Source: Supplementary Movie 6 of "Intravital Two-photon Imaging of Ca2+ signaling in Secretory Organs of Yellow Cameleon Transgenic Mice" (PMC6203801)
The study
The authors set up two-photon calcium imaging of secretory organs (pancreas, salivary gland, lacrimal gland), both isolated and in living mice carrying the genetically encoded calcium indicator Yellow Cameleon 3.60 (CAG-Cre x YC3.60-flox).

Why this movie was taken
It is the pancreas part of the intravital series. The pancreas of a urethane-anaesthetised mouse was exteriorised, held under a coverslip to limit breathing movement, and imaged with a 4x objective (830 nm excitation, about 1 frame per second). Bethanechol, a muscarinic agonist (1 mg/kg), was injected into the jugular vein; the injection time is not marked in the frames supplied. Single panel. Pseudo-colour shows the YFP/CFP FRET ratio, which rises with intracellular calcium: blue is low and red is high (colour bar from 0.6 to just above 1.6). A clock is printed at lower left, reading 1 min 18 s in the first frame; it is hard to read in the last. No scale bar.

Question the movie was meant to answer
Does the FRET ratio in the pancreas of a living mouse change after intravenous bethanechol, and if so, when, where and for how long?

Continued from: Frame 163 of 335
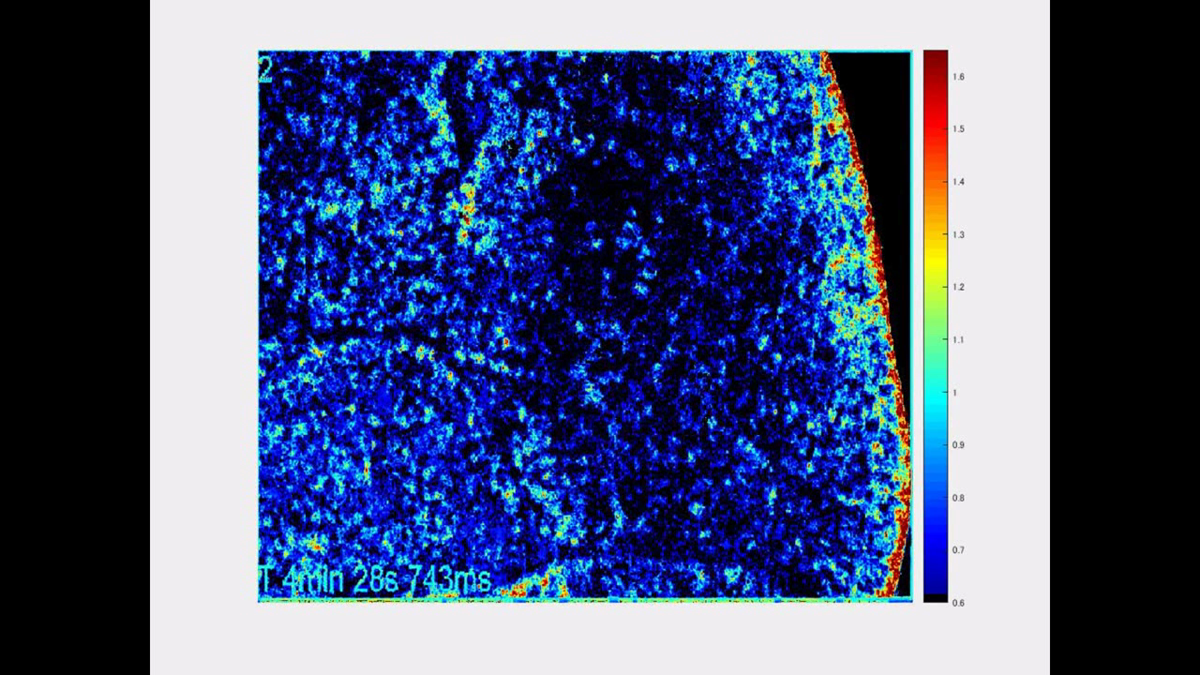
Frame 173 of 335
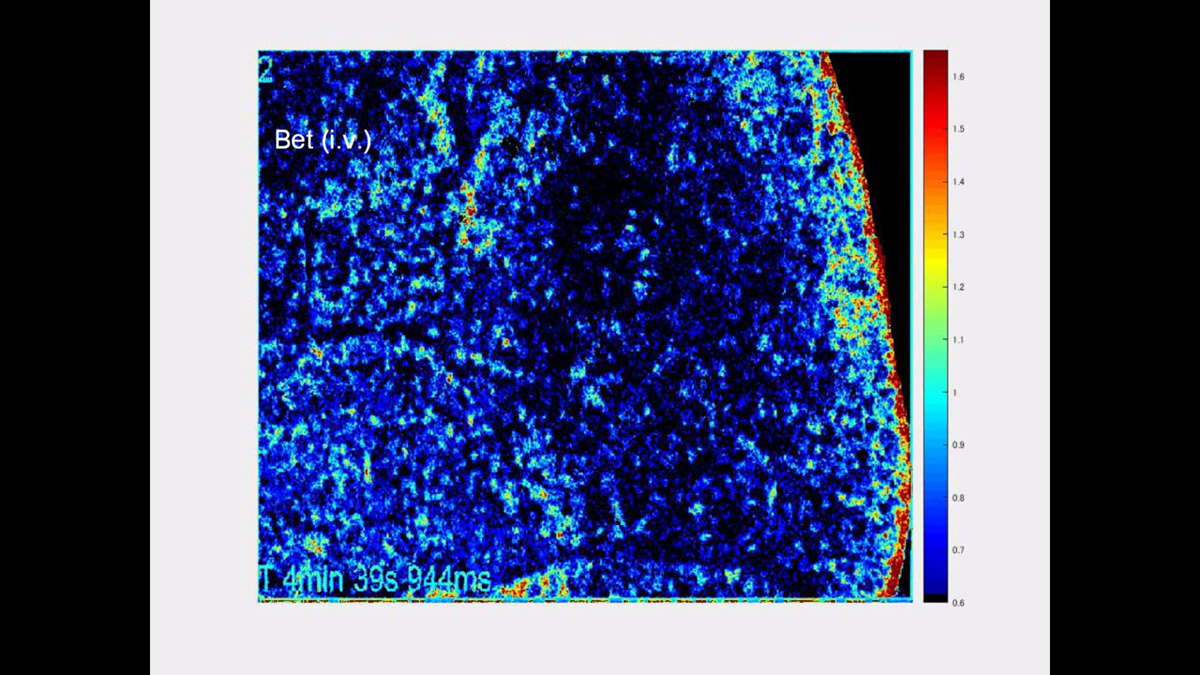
Bethanechol is now being given: the label "Bet (i.v.)" appears at 4 min 39 s, so the injection time is marked after all. If the label marks the start of injection, everything before it is true baseline, and my earlier suggestion of an unresolved drug effect can be dropped.

The pancreas has not yet responded. Most of the parenchyma still reads about 0.6 to 0.9, and no lobules rise together. The drug must pass from the jugular vein through the heart and lungs to the pancreatic arteries, then leave the capillaries before muscarinic receptors can drive IP3 production and calcium release. That probably takes several seconds or more, depending on the speed of injection.

The lower end of the strip beside the upper cleft reaches about 1.3 to 1.5, and patches inside the free margin read slightly higher. Both have fluctuated like this before, while the strand above the lower cleft breaks up further, so none of this is a convincing onset.

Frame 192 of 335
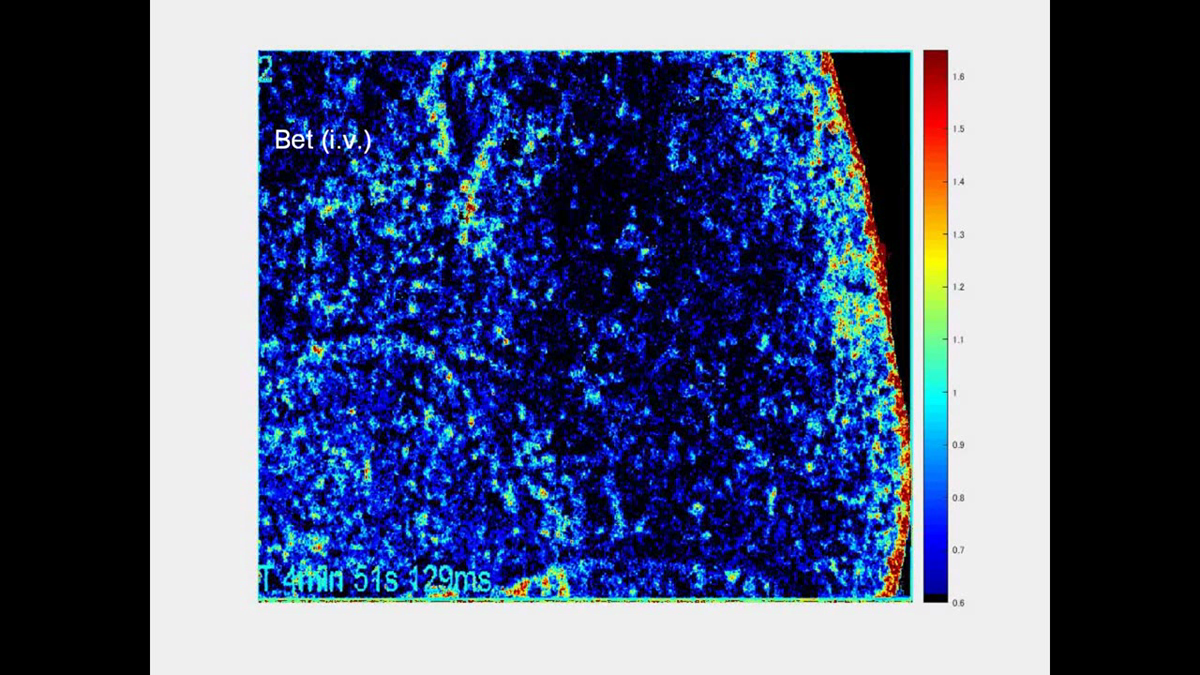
The pancreas still shows no coordinated calcium rise about 11 s after the bethanechol label appeared. At 4 min 51 s most of the parenchyma remains near 0.6 to 0.9, and the central region is still the lowest. Blood could have carried some drug to the gland by now, but a slow injection, passage out of the capillaries and the build-up of IP3 could each delay acinar calcium release. The label also may not mark the exact start of injection.

The spot near the end of the curved cleft holds at about 1.5, while the lower end of the upper strip weakens a little. Neither the tissue below the curved cleft nor the centre gains on average, so early recruitment of acini is not detectable, and the tissue has not shifted. Mixed changes of this size occurred throughout the baseline. A muscarinic onset should make small rises persist and spread across lobules.

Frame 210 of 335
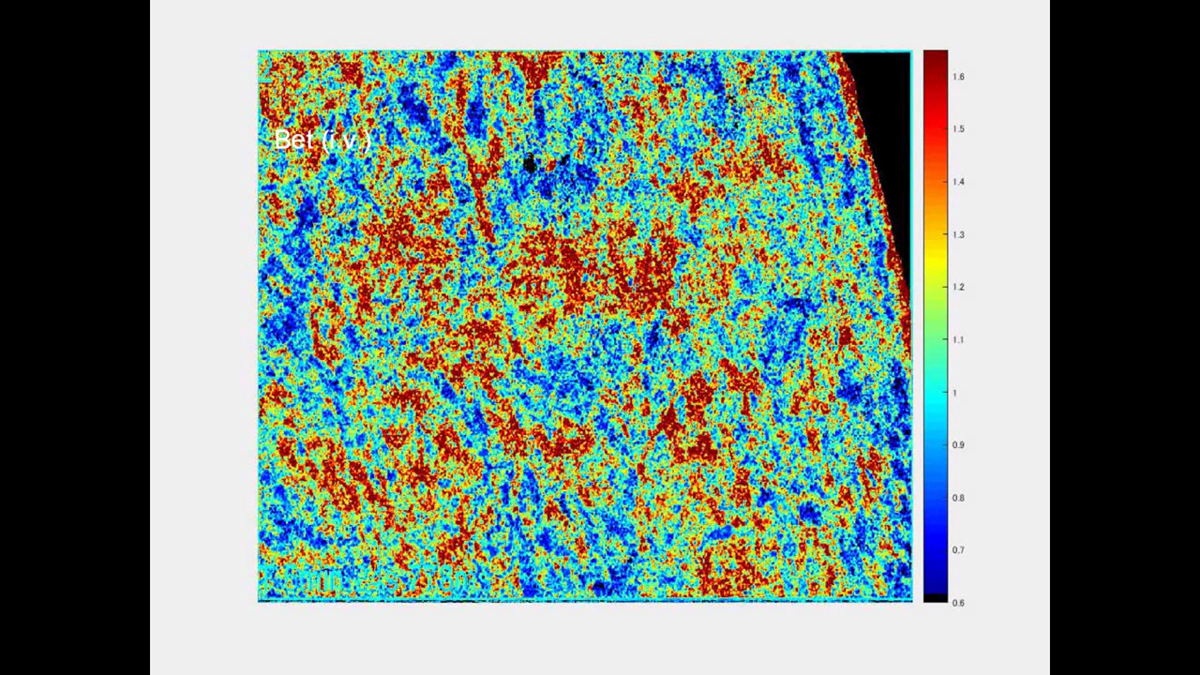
The pancreas now mounts the coordinated calcium rise expected of blood-borne bethanechol. About two-thirds of the parenchyma is clearly above its pre-drug ratio in the first new time point, roughly 22 s after the injection label, and about 95% two time points later. The mean ratio climbs from about 0.7 to 0.9, 1.0 and then 1.16, with about one-sixth of the tissue above 1.5. The delay leaves time for circulation, capillary exit and IP3 build-up.

Acinar cells probably dominate, releasing endoplasmic reticulum calcium through M3 and M1 receptors, with store-operated entry beginning to support the rise. The formerly lowest central region contains some of the strongest responders, so its low baseline did not mean unresponsive tissue. Some neighbouring areas rise less, perhaps reflecting uneven perfusion, lobule sensitivity or non-acinar tissue. Thin strands also rise, including an oblique one that was not visible before the drug, and could be ducts or vessels.

The gland also starts to slide toward the free margin, but the first large rise comes while it is still in place. The displacement reaches about 1% and then 3% of the field width afterwards, so movement did not create the response.

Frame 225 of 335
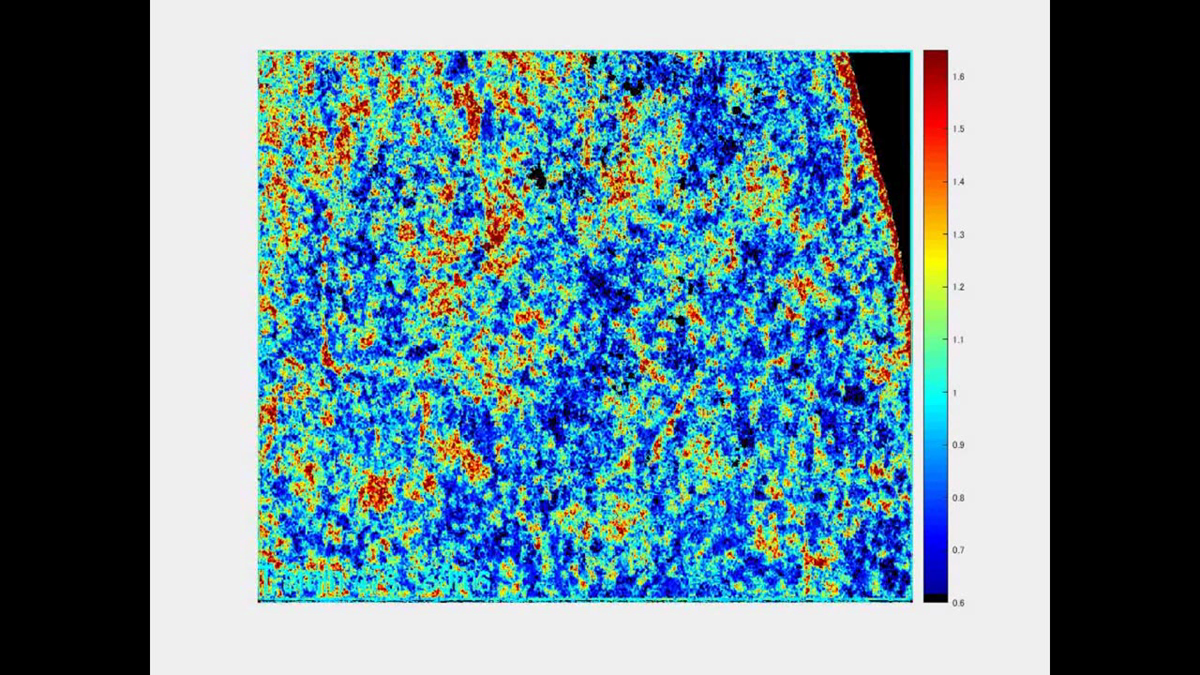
The pancreas holds its calcium peak for one more image and then begins to recover. In the first new time point the mean ratio is almost unchanged at about 1.15; the central cluster falls back, while lobules farther from the margin hold steady or still climb, so the glandular plateau hides different timing from lobule to lobule. In the second, the whole field drops to about 1.0, losing roughly a third of the rise. All regions fall together, centre, margin side and far side alike, and the patches still at 1.3 to 1.5 are scattered rather than confined to one side.

Acinar cells are probably clearing calcium through SERCA and plasma-membrane pumps faster than release and entry replace it. Dilution of the injected bolus, receptor desensitisation or store depletion could each weaken the drive; bethanechol's resistance to cholinesterase makes rapid breakdown unlikely. Sparse sampling could also be catching a trough between oscillations.

The gland finishes most of a slide toward the free margin during the first of these steps, a total of about 6% of the field width. The fall in the second step comes after the tissue has nearly stopped moving, so it is a genuine decline in the ratio rather than a change of scene.

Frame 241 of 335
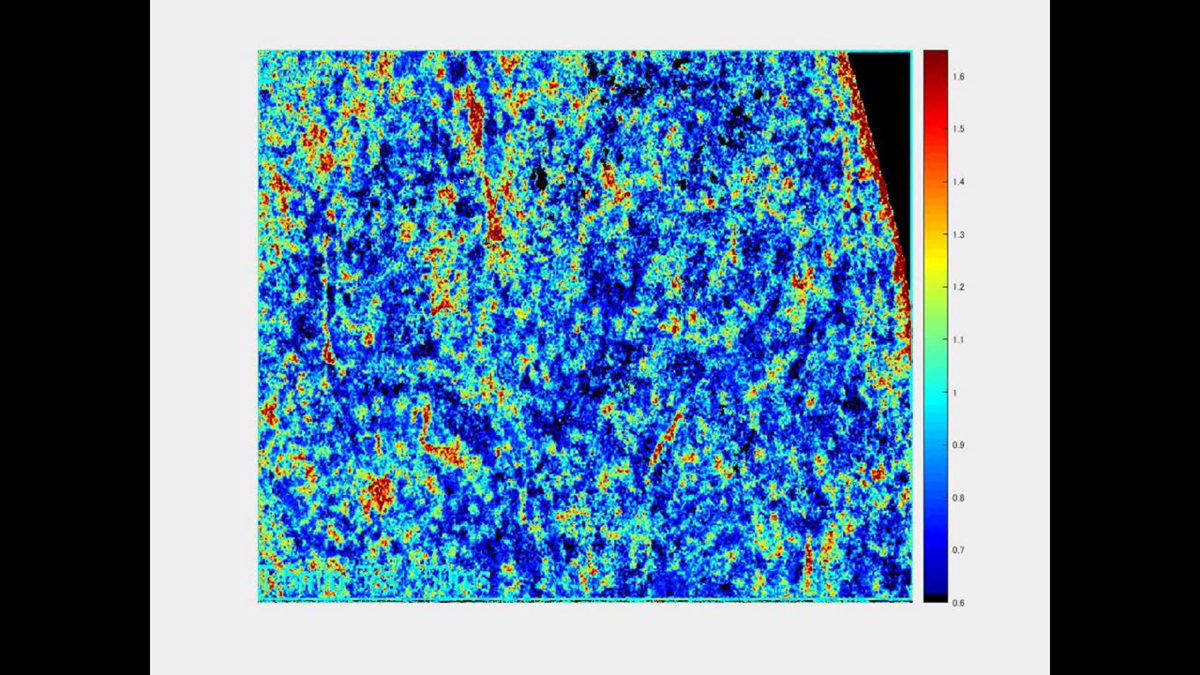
The pancreas continues to recover from the bethanechol response, with lobules on both the margin side and the far side falling again. In the single new time point, about 35 s after the first peak image by counting 11 s steps, the mean ratio reaches about 0.9, roughly half of the rise is gone, and broad patches at 1.3 to 1.5 shrink to scattered spots. The share of the rise that remains varies from patch to patch, about a third to nearly two-thirds, but shows no consistent gradient away from the margin. Acinar cells are probably clearing calcium at locally different rates, perhaps because perfusion or sensitivity differs. A steady fall shared by most lobules makes a single oscillation trough less likely, though sparse sampling cannot rule it out.

High ratios persist in narrow strands and one compact cluster, which barely change while the surrounding tissue falls. Followed as the same piece of tissue, the cluster was only about 0.8 and the oblique strand near the bottom of the scale before the drug, so both probably responded to it. The strand could be a duct or vessel and the cluster an islet or slow acini. A change of depth when the gland slid could also have brought them into view.

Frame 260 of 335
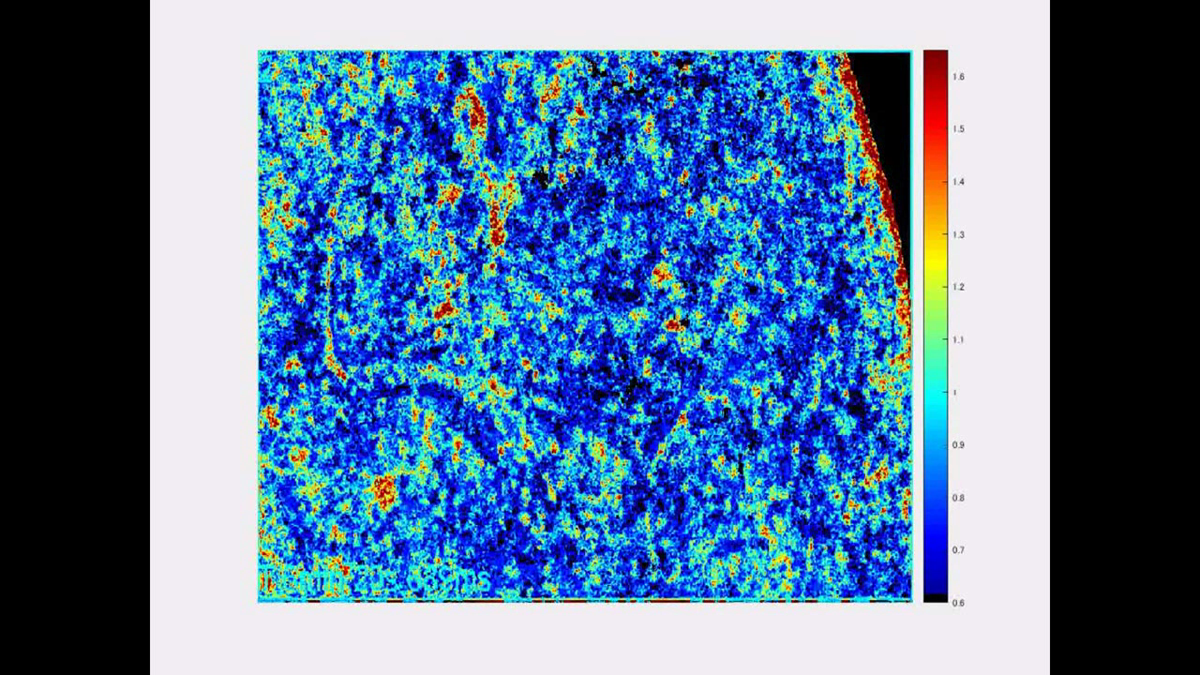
The pancreas settles further toward its resting calcium level, but the response is not over by roughly 6 min 20 s, counting 11 s steps. The mean ratio is about 0.85 against 0.68 before the drug, so about a third of the rise remains nearly a minute after the peak. The fall has slowed markedly: half the rise was lost in the first half-minute, and little in the latest step. The scattered raised spots thin out over two new time points, and no second coordinated rise appears.

In isolated acini, carbachol can produce a calcium peak followed by a plateau (PMC8492327). The slow tail here could be a weak, declining version, with store-operated entry still feeding the cytosol, or simply waning drug while pumps clear calcium and refill the stores.

The bent strand near the compact cluster fades first, then the oblique strand drops, which fits responding structures that recover late. The cluster stays high. Two small central spots sharpen to about 1.5; allowing for the gland's slide, they sit where the small central cluster lay before the drug, when it peaked near 1. They may be acini or other cells that recover slowly.

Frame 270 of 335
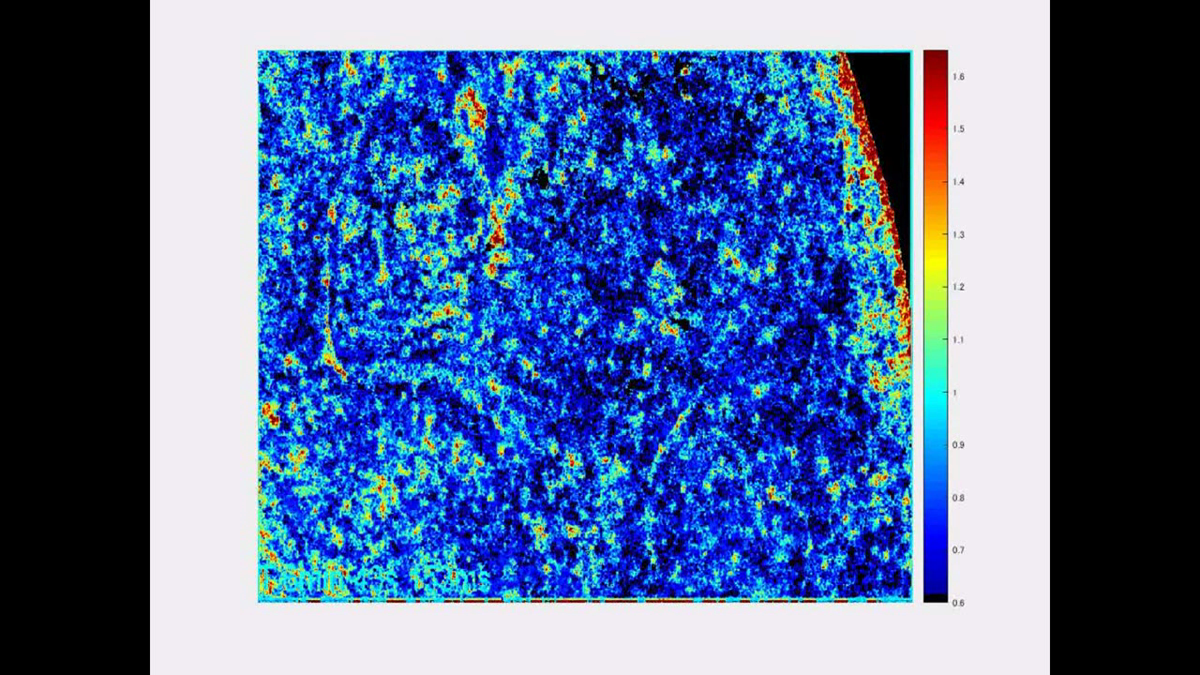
The pancreas continues its slow return to resting calcium, and the last compact sites of high ratio now fade too. Over two new time points, to roughly 6 min 43 s by counting 11 s steps, the mean ratio falls from about 0.85 to 0.78, leaving about a fifth of the rise. The compact cluster farther from the free margin shrinks, then breaks into scattered spots mostly near 1 to 1.3. The tissue is now stationary, so its loss is unlikely to come from sideways movement and fits slow recovery in acini or islet cells.

The two central spots and the oblique strand also dim, mainly in the second step. Calcium pumps are probably outpacing a waning muscarinic drive, with no sign of a new gland-wide oscillation. The central region is lowest, as before the drug, but has not fallen below its pre-drug level, so there is no undershoot.

The strip beside the upper cleft remains high. It was already raised before bethanechol, at about 0.95, but it rose to nearly 1.4 with the rest of the gland and is still about 1.1, so it combines a fixed offset with a response that is recovering.

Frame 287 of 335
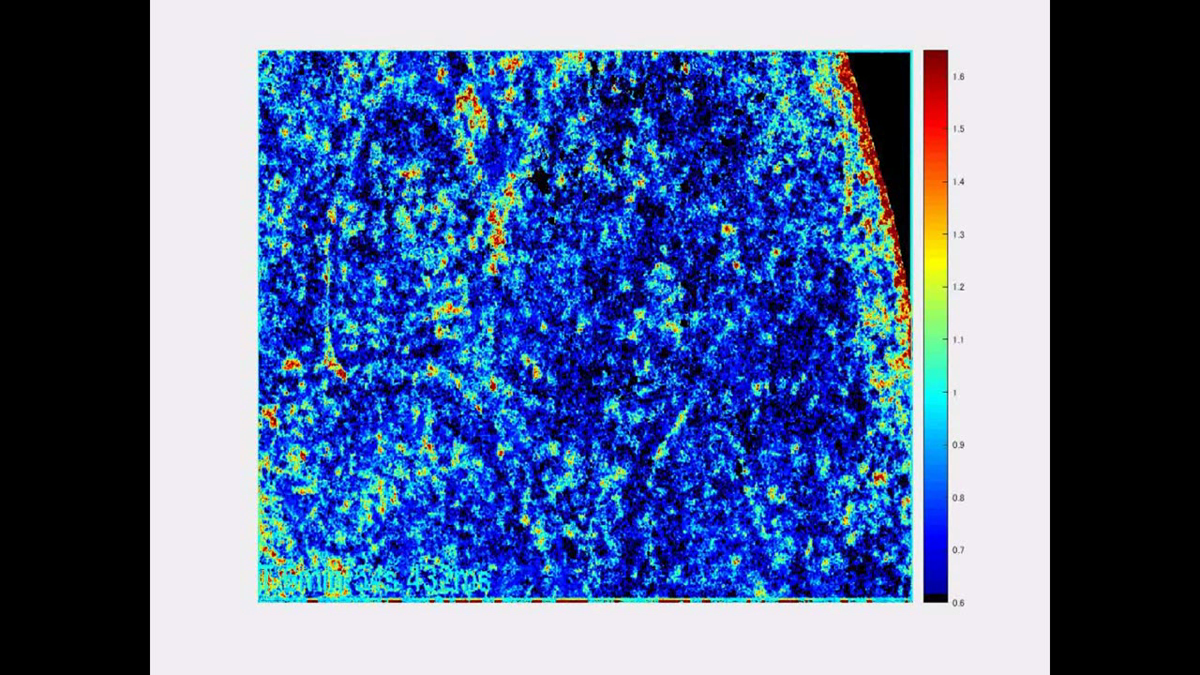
The pancreas is now approaching its resting calcium level, with most of the parenchyma near 0.6 to 0.9 and no second muscarinic wave. In the single new time point, about 6 min 54 s by counting 11 s steps, the mean ratio eases only slightly and is still about 0.1 above its pre-drug value. The two small central spots become more diffuse and drop a little further. If these are slow acini, their pumps are probably still finishing calcium clearance, but a low-signal gap beside one of them narrows at the same step, so a small change in focal depth may contribute.

A few compact spots nearer the free margin reach about 1.4 to 1.5. Isolated acinar activity is possible, but they do not recruit neighbours, and similar spots occurred before bethanechol.

The oblique strand pauses in its decline while the tissue around it is low. It was not visible in this tissue before the drug and appeared with the response, so it is more likely a duct, vessel or line of cells recovering slowly than a structure with a fixed ratio offset, unless the gland's slide also brought it into focus.

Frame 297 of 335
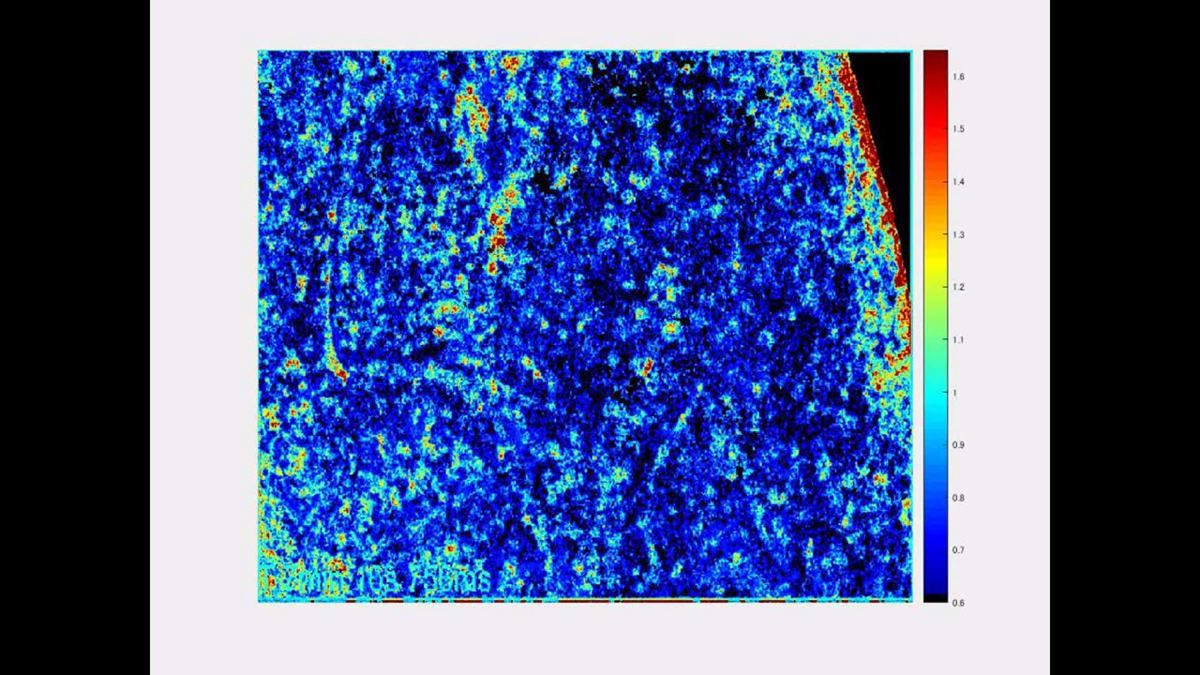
The pancreas is still edging back toward resting calcium about 2.5 min after the bethanechol label, with most of the parenchyma at 0.6 to 0.9 and no second wave. The partly legible clock fits 7 min 16 s. The mean ratio, about 0.75, remains slightly above its pre-drug level.

The two small central sites sharpen again in the first new time point, one reaching about 1.3 to 1.4, as the low-signal gap beside it widens. Their brief dip was therefore probably a small change in depth or noise rather than the end of calcium clearance. The compact spots nearer the free margin vanish or weaken in the same step, and a new one of about 1.5 appears in the second, without recruiting neighbours. Brief activity in a few acini is possible, but noise would look the same; the tissue hardly moves sideways.

The oblique strand looks more broken up in the second step, though its peak ratio hardly changes, continuing a slow fade from its level during the response. Lobules farther from the margin read slightly lower, consistent with the last drug effect waning, although bleaching could contribute.

